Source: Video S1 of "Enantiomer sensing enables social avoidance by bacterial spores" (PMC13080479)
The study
The authors expose dormant Bacillus subtilis spores to the two mirror-image forms of the amino acid alanine (L-ala and D-ala), alone and together, and use microscopy to follow whether and when individual spores germinate.

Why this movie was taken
It is part of the basic description of how spores of a non-domesticated strain (NCIB 3610, wild type) behave with each form of alanine. Spores are immobilised on agarose pads and filmed by phase contrast, with no fluorescent marker. In this imaging dormant spores are phase-bright (white) and germinated, hydrated spores are phase-dark. Three separate fields are stacked: top, 0.1 mM L-ala; middle, 0.2 mM D-ala; bottom, 0.1 mM L-ala plus 0.2 mM D-ala. The printed clock is hours:minutes and runs from 00:00 to 02:00, with about 5 min between frames; imaging was at 30°C. Scale bar 5 µm.

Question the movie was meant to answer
Does the state of individual spores change over two hours in each of the three conditions, and if so, when and in which spores?

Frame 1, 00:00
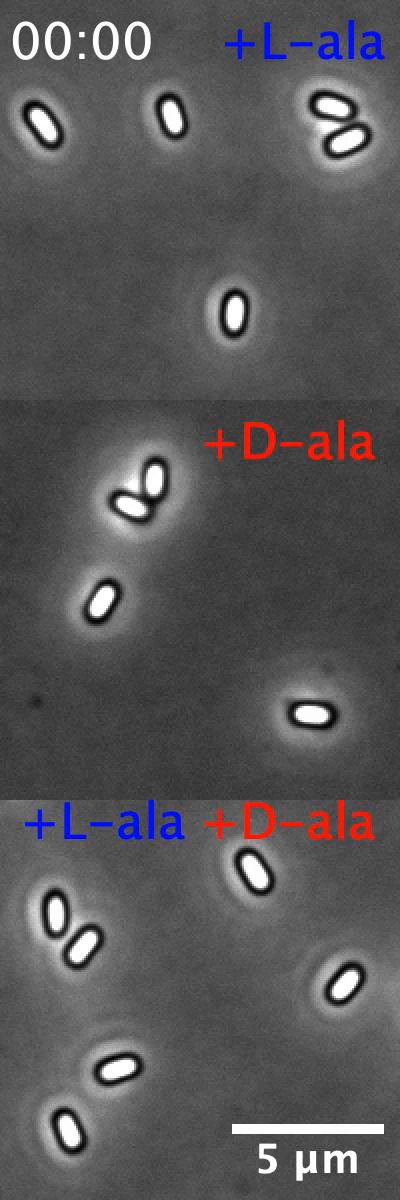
Each *B. subtilis* spore here is a dormant cell whose core is kept nearly dry and packed with calcium-dipicolinic acid (Ca-DPA), enclosed by an inner membrane, a peptidoglycan cortex and a protein coat. That dense, dehydrated core refracts strongly, so phase brightness reports dormancy directly. From other work, L-alanine binds the GerA receptor complex in the inner membrane, which behaves as a nutrient-gated ion channel. Ion release is followed by Ca-DPA efflux through the SpoVA channel, then lytic enzymes degrade the cortex and the core takes up water and turns phase-dark. D-alanine is known to antagonise this response, probably by competing at the receptor, and spores carry an alanine racemase that can interconvert the two forms. The experiment therefore asks whether L-alanine alone triggers germination, whether D-alanine alone does anything, and whether a twofold excess of D-alanine holds back L-alanine.

At 00:00 all fifteen spores are still dormant: five with L-alanine, four with D-alanine and six with both have uniformly bright cores, with none grey or dark. No core has yet visibly lost its Ca-DPA or rehydrated, so the three groups start from the same state. Spores commonly differ in receptor number, so any response will probably be staggered, even between touching neighbours.

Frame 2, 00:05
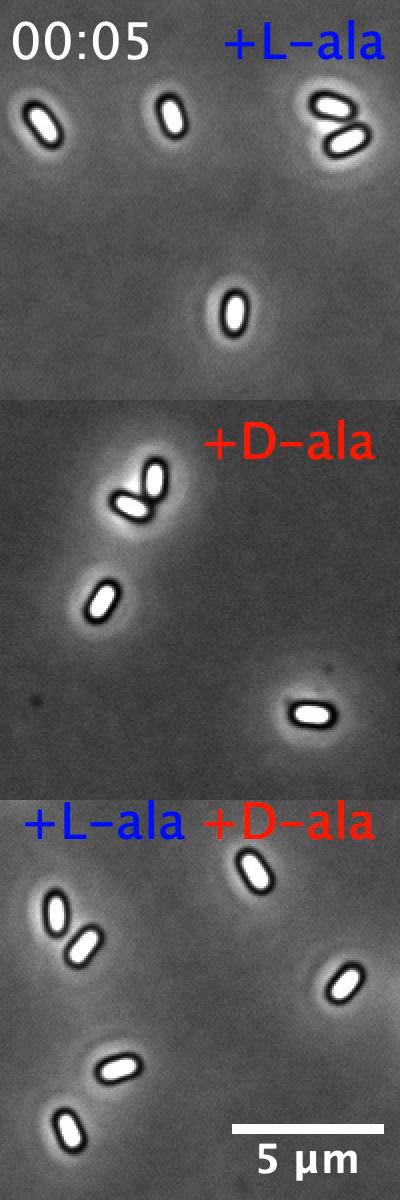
All fifteen spores remain dormant five minutes in, including the five exposed to L-alanine alone: every core is still as bright as at the start, so none has visibly released enough Ca-DPA or taken up enough water to lower its refractivity. This does not mean that L-alanine has gone unsensed. In other work on *B. subtilis*, a variable lag separates nutrient binding from rapid Ca-DPA release, and early steps such as receptor activation and ion efflux barely alter phase brightness. The L-alanine spores may therefore be in that lag, which a modest 0.1 mM dose would probably lengthen, or may not yet have crossed the threshold for commitment; phase contrast cannot separate the two. Because L-alanine alone has not yet produced a visible response, the unchanged spores with D-alanine or both forms cannot yet be read as evidence of inhibition.

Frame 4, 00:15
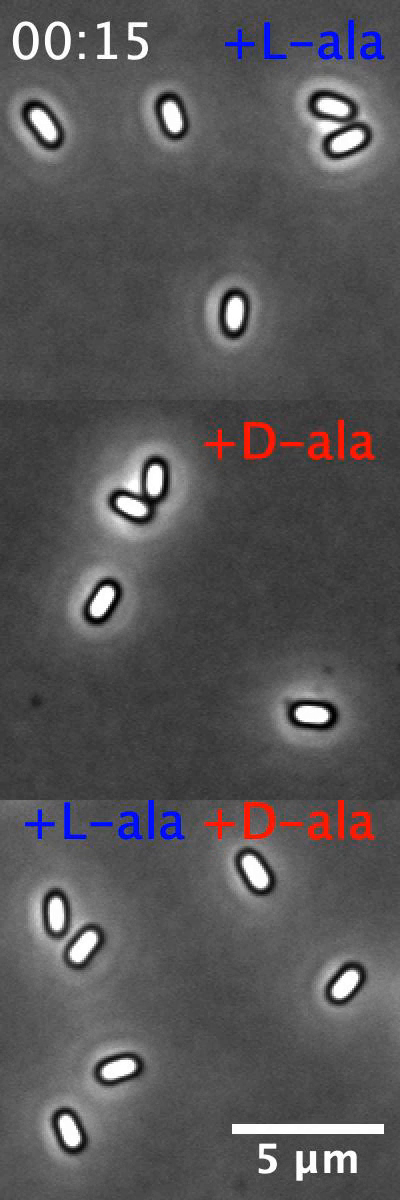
All fifteen spores are still dormant at 15 minutes, with every core as bright as before, so none has visibly released its Ca-DPA or rehydrated in any condition. A germination event between frames would not have been missed: in other work, rapid Ca-DPA release takes only a few minutes once it begins, and the darkening that follows does not reverse.

The five L-alanine spores have therefore each gone at least 15 minutes without a visible response. At saturating L-alanine, many *B. subtilis* spores typically germinate on this timescale, so 0.1 mM probably leaves many GerA receptors unoccupied and slows the approach to commitment. Low receptor number or slow germinant access through the coat could also contribute. With no response yet to L-alanine alone, the mixed condition still says nothing about D-alanine inhibition.

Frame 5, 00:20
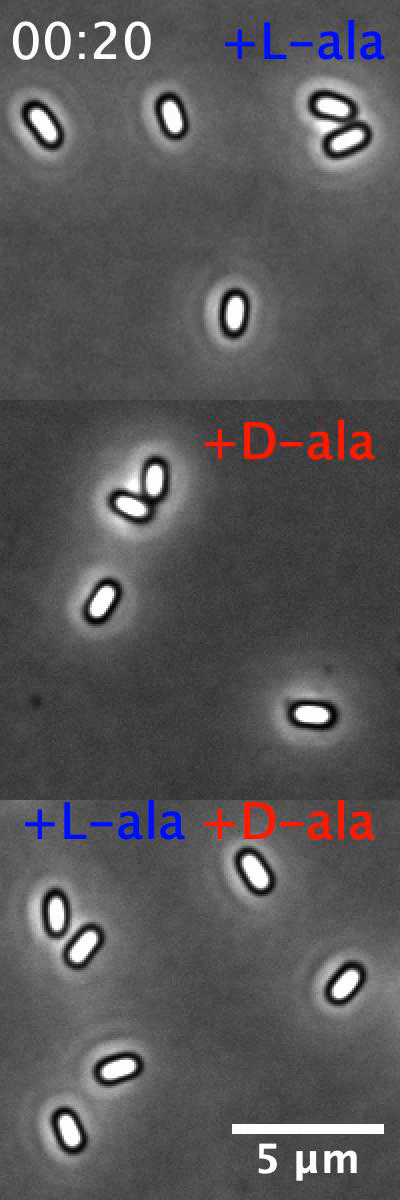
The first sign of germination has appeared with L-alanine alone. In one spore of the touching pair, the lower one, the bright core area has shrunk by about a fifth since 00:15, while its partner and the other three L-alanine spores are unchanged. Its outline has hardly moved, so this is probably an early, partial loss of Ca-DPA before the rapid phase. In *Clostridium sporogenes*, a slow leak of about 5% of the Ca-DPA comes before rapid release [PMC5661016]. The core centre is displayed at full white, so the loss shows only where the bright area retreats, and smaller leaks elsewhere could go unseen.

The long wait fits weak stimulation at 0.1 mM: receptors are probably occupied only part of the time, so each spore's signal builds slowly toward the point where SpoVA channels open. Stepwise potassium loss has been proposed as that hidden build-up, but the dye evidence for it is disputed [PMC10653816]. No spore with D-alanine or both forms shows the same retreat, but one dimming spore is too little to judge inhibition.

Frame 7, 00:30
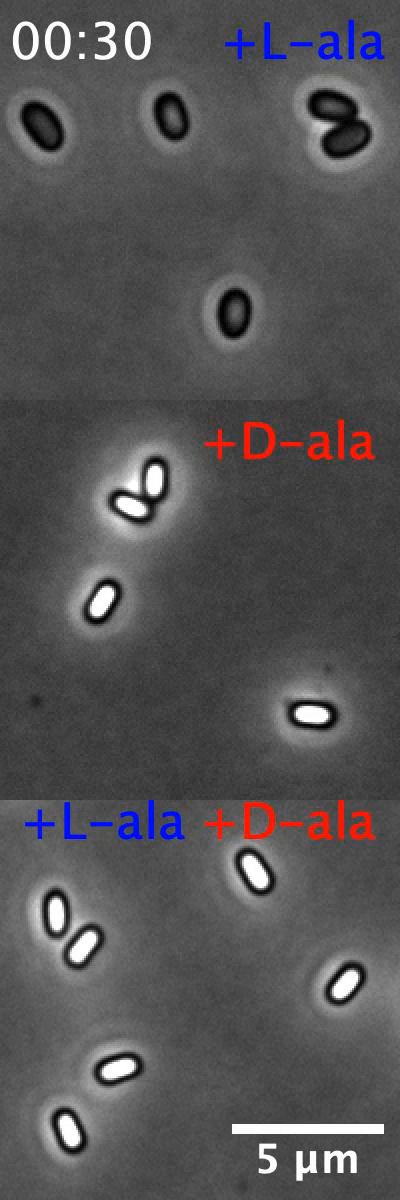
All five spores with L-alanine alone have germinated, after at least 20 minutes in which none lost its overall brightness. By 00:25 the touching spore that had begun dimming at 00:20 was dark grey, and the isolated spore at the far end was caught midway, its core grey and the cell already about a tenth wider. The other three were still bright at 00:25, though one had lost nearly a fifth of its bright core area, and all three had dropped to grey centres by 00:30. This is the abrupt switch expected once SpoVA channels open, Ca-DPA escapes and water replaces it, preceded in some spores by a small early loss of refractivity.

The two early spores darkened and widened further by 00:30, consistent with cortex breakdown letting the core swell and hydrate. The long wait was therefore a lag, not a failure to respond. Touching spores still committed separately, so timing was probably set within each spore.

All four D-alanine spores and all six with both forms remain bright. D-alanine does not trigger germination here so far, and the mixed result now supports inhibition of L-alanine signalling, probably at GerA, though a delay rather than a block remains possible.

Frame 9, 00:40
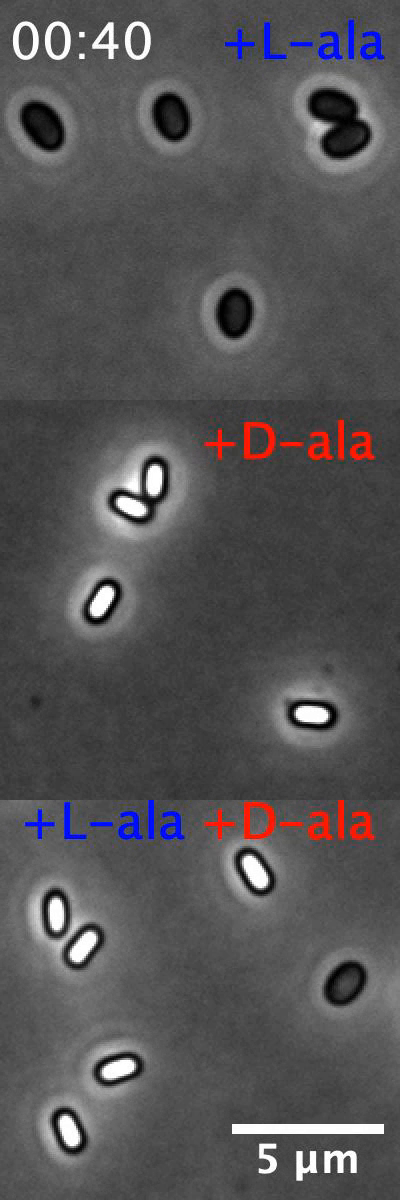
One of the six spores given both forms of alanine has now germinated, so the D-alanine excess does not stop every spore from responding. This isolated spore still looked bright at 00:35, but its bright core area had already shrunk by about a tenth, probably an early, partial Ca-DPA loss. By 00:40 its core is dark grey and the cell wider, as expected after Ca-DPA loss, cortex breakdown and core hydration. Most of the switch fits within one five-minute step, as in L-alanine alone, but came at least five minutes after the last of those spores. D-alanine therefore probably acts before commitment, reducing GerA activation, rather than slowing the later steps. This spore may have had more receptors or a lower threshold; racemase changing the local alanine balance is another possibility.

The other five mixed spores and all four with D-alanine alone remain dormant. The L-alanine spores that germinated last darkened further, mostly by 00:35, consistent with hydration finishing; none has begun to elongate.

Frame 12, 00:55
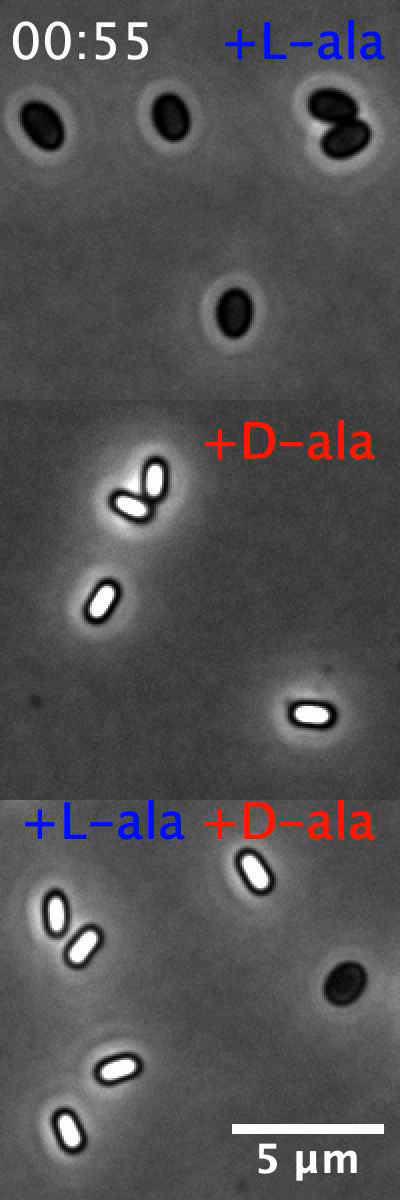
The one spore that escaped inhibition in the mixture has been finishing its core hydration. Its centre, still greyish at 00:40, darkened mostly by 00:45 and only slightly afterwards. The fast drop in refractivity followed by a slower tail fits rapid Ca-DPA loss, then water uptake as lytic enzymes open the cortex. The L-alanine spores also darkened further after their switch, so D-alanine does not noticeably hinder these late steps once a spore has committed.

No other spore has germinated. The remaining five in the mixture are still fully bright 25 minutes after the last L-alanine spore turned dark, which makes a brief delay less likely and sustained suppression of receptor signalling more likely. The Ca-DPA presumably released by the escaped spore has not visibly triggered its neighbours, probably because it dilutes quickly. The four spores with D-alanine alone also remain dormant.

The germinated L-alanine spores have not elongated. They may still be rebuilding metabolism, or alanine alone may not support outgrowth.

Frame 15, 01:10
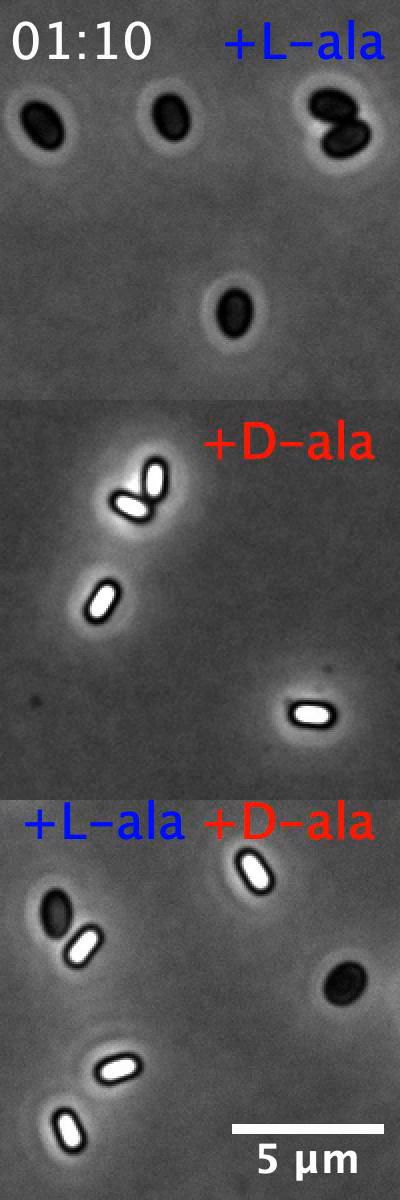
A second of the six spores given both forms of alanine has now escaped inhibition. At 01:05 its centre was still at full brightness, but the bright core area had shrunk by about a fifth since 01:00, so refractivity was already falling, probably from an early Ca-DPA leak. By 01:10 its core is dark grey and the cell wider at almost unchanged length, which fits Ca-DPA loss and water uptake as the cortex loosens. Its centre is still paler than that of the spore that switched by 00:40, so hydration is probably unfinished.

This germination comes about 30 minutes after the first escape, so the sustained suppression I favoured at 00:55 is leaky. D-alanine probably lowers GerA activation enough that spores reach commitment late and at scattered times, if at all. The closest neighbour keeps its full bright area despite presumably similar alanine around it, which points to differences within each spore, such as receptor number or racemase activity.

The four D-alanine spores remain dormant, so any conversion to L-alanine has not been enough to trigger them. The germinated L-alanine spores still show no outgrowth.

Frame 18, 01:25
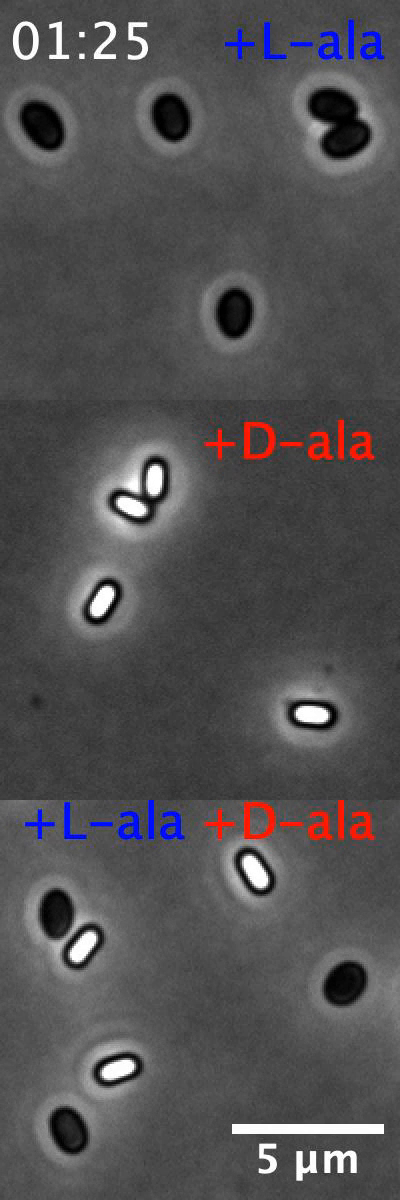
A third of the six spores given both forms of alanine has now germinated, and this one was caught partway through. It was bright at 01:10, with no clear early dimming. By 01:15 its core had dropped to light grey and the cell was already about a tenth wider; by 01:20 it was dark and wider still, and by 01:25 it was a little darker and about a fifth wider than when dormant. Loss of refractivity and widening therefore overlapped at this sampling, although the changing edge contrast could exaggerate the early widening. In the known order, Ca-DPA release with partial hydration precedes cortex breakdown, which lets the core expand fully; the continued widening after the main brightness drop is compatible with that but does not resolve the order. The second escaped spore finished most of its darkening by 01:15.

Half of the mixed spores have now escaped, at roughly 00:40, 01:10 and 01:15, so D-alanine inhibition looks increasingly like a strong, variable delay, at least for these spores. Slow accumulation of weak GerA signalling could explain this; so could racemase gradually shifting the alanine balance. The other three stay bright, including the one beside a germinated neighbour.

All four D-alanine spores remain dormant, and the germinated L-alanine spores show no outgrowth.

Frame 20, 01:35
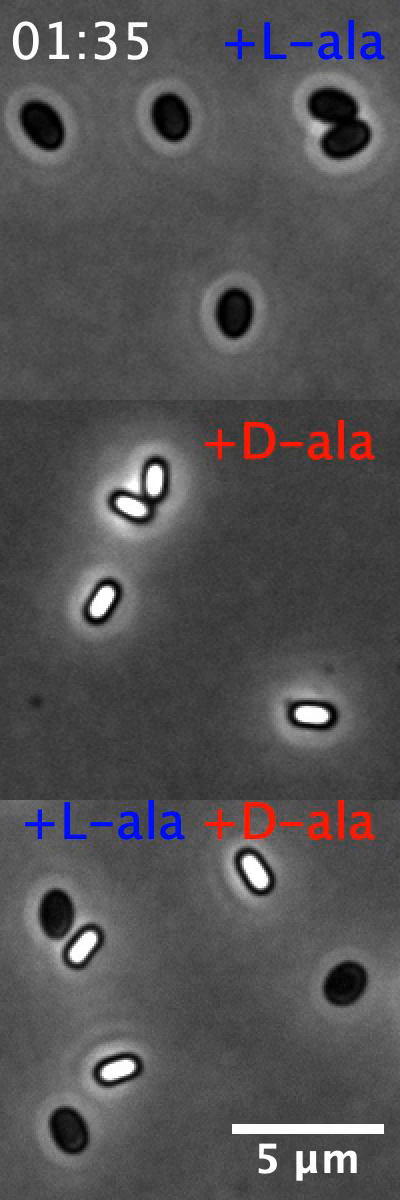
No spore changed state in these ten minutes: three of the six spores given both forms of alanine remain germinated and three remain fully bright, as do all four with D-alanine alone. The three bright spores in the mixture have now waited about 20 minutes since the last escape, but the first two escapes were about 30 minutes apart, so this pause cannot distinguish a permanent block from a longer delay. Their GerA signalling probably still falls short of the level that opens SpoVA channels, though any slow ion loss would be invisible here.

The L-alanine spores have kept their dark cores and rounded shape for over an hour since germinating, with no elongation. Hydration therefore appears complete without visible outgrowth. Alanine may be enough to end dormancy but too little to support growth, although outgrowth can also be slow at 30°C.

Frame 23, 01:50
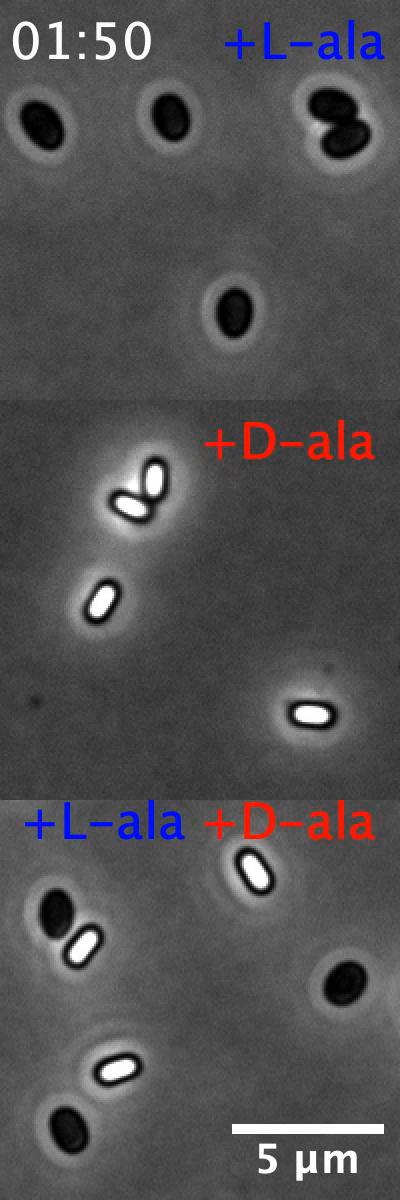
No spore changed state in these fifteen minutes: the three dormant spores in the mixture and all four with D-alanine alone keep fully bright cores, so none has undergone major Ca-DPA loss. The mixture has now gone about 35 minutes without an escape, its longest pause since the first one. If racemase were steadily shifting alanine toward the L-form across the whole pad, escapes should become more frequent, so this pause slightly weakens that idea; local conversion at individual spores remains possible. The holdouts probably have fewer GerA receptors or a higher commitment threshold, but with only three left, a gap this long could also be chance.

The dark spores in both L-alanine-containing conditions keep the same size and shape. Those with L-alanine alone have now spent about 80 minutes germinated without elongating, which increasingly suggests that alanine ends dormancy here without supplying enough for outgrowth.

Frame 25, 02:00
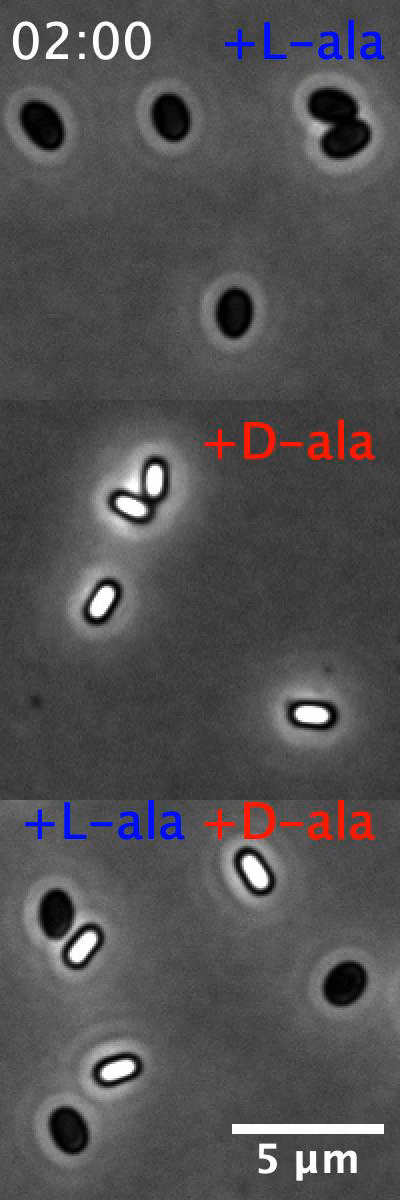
No spore changed state in the last ten minutes, so the two hours end with all five L-alanine spores germinated, all four D-alanine spores dormant, and the mixture split evenly, three dark and three fully bright. The mixed holdouts have gone about 45 minutes since the last escape. D-alanine therefore delayed some spores and held others dormant throughout, probably because weakened GerA signalling brings only the more sensitive spores to commitment.

The dormant spores keep the same bright cores and narrow shape, so they have retained most of their Ca-DPA and an intact cortex. The movie cannot show whether they have lost ions silently, or whether they would germinate if D-alanine were removed or more L-alanine added. With so few spores, the fractions are only rough.

The germinated spores still have not elongated, about 90 minutes after L-alanine triggered the first group, so release from dormancy remains separate from growth here.

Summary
A dormant *B. subtilis* spore keeps its core dry and rich in Ca-DPA, so it is phase-bright. From other work, L-alanine activates the GerA receptor, SpoVA channels release Ca-DPA, and cortex breakdown lets the core hydrate and swell. All fifteen spores began dormant and kept bright centres through 00:20, when one L-alanine spore's bright core area had begun to shrink. By 00:25 that spore was dark grey and a second was midway; the other three lost their brightness by 00:30, so a lag of about 20 minutes preceded an abrupt switch. All four D-alanine spores stayed dormant to 02:00. With both forms, three of six germinated late: one by 00:40, one by 01:10, and a third that was grey at 01:15 and dark by 01:20. The other three stayed bright throughout. D-alanine therefore probably weakens GerA activation, delaying some spores and holding others dormant for at least two hours. Germinated spores became wider and darker but did not elongate, so dormancy ended without visible outgrowth.

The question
Yes, for these fields, spore state changed in two of the three conditions. All five L-alanine spores germinated between about 00:20 and 00:30. No D-alanine spore changed. In the mixture, the isolated spore switched between 00:35 and 00:40, and two more made their main switch at 01:05–01:10 and 01:10–01:15; three stayed dormant. The frames at 00:20, 00:30, 00:55, 01:25 and 02:00 show this. The movie answers clearly what each spore did and when, to about five minutes. It only partly supports general rates or D-alanine inhibition: numbers are small, and it includes no alanine-free field. The study's companion dose movie helps: only 3 of 17 spores germinated at the same mixed dose, so one half is not a reliable rate. With 0.2 mM D-alanine, raising L-alanine to 1 mM let nearly all germinate, so the inhibition can be overcome, as competition predicts. At 0.001 mM L-alanine without D-alanine none of nine did, so dormancy in D-alanine alone needs no active block. Its 0.1 mM L-alanine field includes these same spores and is not a full repeat. This movie shows neither the mechanism nor whether removing D-alanine restores germination.

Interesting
First, L-alanine spores switched within about ten minutes of each other, whereas the mixed spores that escaped spread over about 35 minutes. Competition may amplify differences in receptor number or threshold. Confidence is low to moderate, given few spores. Time hundreds of spores across D:L ratios, with tagged GerA and a racemase mutant.

Second, four of the eight germinating spores, two with L-alanine and two in the mixture, lost about 10–20% of their bright core area in the frame before they switched; spores that stayed dormant varied by at most about 5%. A slow early Ca-DPA leak, known from *Clostridium sporogenes* [PMC5661016], may explain this. The dimming is clear, but its cause is inferred and core centres are displayed at full white. Two spores caught midway, one in each condition, were grey and already about a tenth wider, so five-minute sampling does not separate Ca-DPA loss from swelling. Image every few seconds without saturation, in wild type and in *cwlJ sleB* mutants, which cannot degrade cortex.

Third, spores that escaped D-alanine then darkened and widened much like L-alanine spores, suggesting that D-alanine acts before commitment. Confidence is moderate, because five-minute sampling could hide slower steps. Add D-alanine before, during and after L-alanine exposure, tracking potassium and Ca-DPA release; triggering germination with a GerA-independent germinant should bypass the block.

